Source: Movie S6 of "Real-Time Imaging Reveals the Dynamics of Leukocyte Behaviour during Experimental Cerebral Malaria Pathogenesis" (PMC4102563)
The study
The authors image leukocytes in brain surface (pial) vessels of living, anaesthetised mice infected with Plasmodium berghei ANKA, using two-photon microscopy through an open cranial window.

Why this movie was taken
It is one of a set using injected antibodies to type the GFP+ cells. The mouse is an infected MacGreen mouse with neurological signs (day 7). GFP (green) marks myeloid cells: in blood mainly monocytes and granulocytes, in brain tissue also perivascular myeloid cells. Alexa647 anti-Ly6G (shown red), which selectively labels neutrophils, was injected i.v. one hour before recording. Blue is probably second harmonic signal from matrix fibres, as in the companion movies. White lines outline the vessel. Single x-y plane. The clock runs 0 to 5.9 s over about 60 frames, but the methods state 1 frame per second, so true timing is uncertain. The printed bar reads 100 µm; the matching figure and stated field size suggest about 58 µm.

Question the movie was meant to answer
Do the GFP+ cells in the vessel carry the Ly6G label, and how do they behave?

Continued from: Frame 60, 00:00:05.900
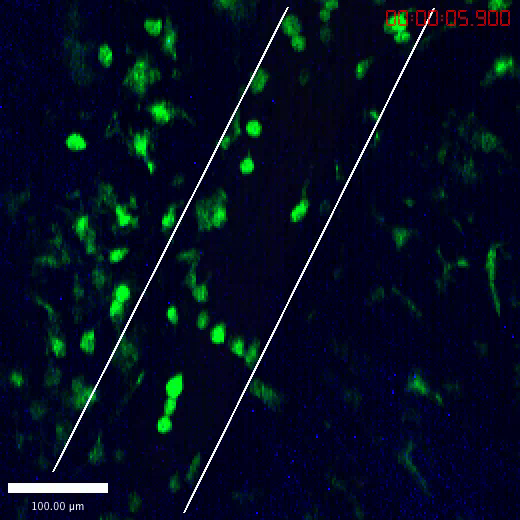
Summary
In experimental cerebral malaria, brain ICAM-1 rises nearly tenfold and VCAM-1 about twofold, and leukocytes adhere in pial venules (PMC3118350). Here GFP+ myeloid cells, mostly compact and about 8–11 µm across, are held in a pial vessel, while branched or elongated macrophage-like cells lie outside.

The recording is one 12-image sequence repeated throughout, identical down to its noise. The evidence spans only 0–1.1 s on the clock, or about 11 s at 1 frame per second. The repeats give no longer hold, breathing rate or proof that a structure is stable.

Within the sequence, the row and cluster keep their order and cells shift about 1–3 µm, mostly with the tissue. The branched cell sharpens at 0.3 s and nearly vanishes at 0.4 s, so focus changes. No capture, detachment, rolling, passing cell or wall crossing is visible, whereas companion brain recordings show many GFP+ cells present in one image and gone in the next.

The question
Partly. No GFP+ cell in the vessel shows clear Ly6G label in any of the 12 images; the signal there is about that of a faint haze in the lumen. The haze probably comes partly from circulating antibody, though autofluorescence is possible. Neutrophils also carry Csf1r-driven reporters (PMC5834790), so a held neutrophil should be GFP+ and Ly6G-labelled. Its absence favours monocytes.

In companion recordings, injected anti-Ly6G labels GFP+ leukocytes in skin vessels and anti-Ly6C labels many held cells in infected brain vessels. These support the method and the monocyte reading, but no labelled neutrophil serves as a positive control in this mouse. The streak at 0.3 s is not cell-shaped, and cells outside the vessel may not have been reached.

The cells are held in place rather than flowing or rolling fast. The time is too short for a 30 s adhesion criterion. The upper pair keeps its 22 µm spacing within less than 1 µm, so at 1 frame per second these two either rest or crawl in step; by the printed clock, crawling is untestable.

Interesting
1. Two vessel cells carry thin extensions pointing the same way (0.3 s), and a dim cell shows a hair-thin strand about 30 µm long in one image (0.4 s). Shear may draw out tails or membrane tethers. Low confidence: thin processes leave focus easily, and flow direction is unseen. Fast z-stacks with a plasma tracer and membrane dye could test this, with brief flow changes.

2. Several cells form a row slanting across the vessel to the far wall. They could mark a patch of adhesive endothelium, or lie in a small vessel crossing above or below. The row is clear; its cause is uncertain. A plasma dye, three-dimensional imaging and ICAM-1/VCAM-1 labelling would separate these.

3. Rounded GFP+ cells outside the outlines, including a touching pair resolved at 1.1 s, resemble the held cells. They could be emigrated monocytes, resident macrophages or cells in other vessels. Low confidence. Intravascular CD45 labelling, a CCR2 reporter and tissue staining for CD206 and Ly6C could distinguish them.

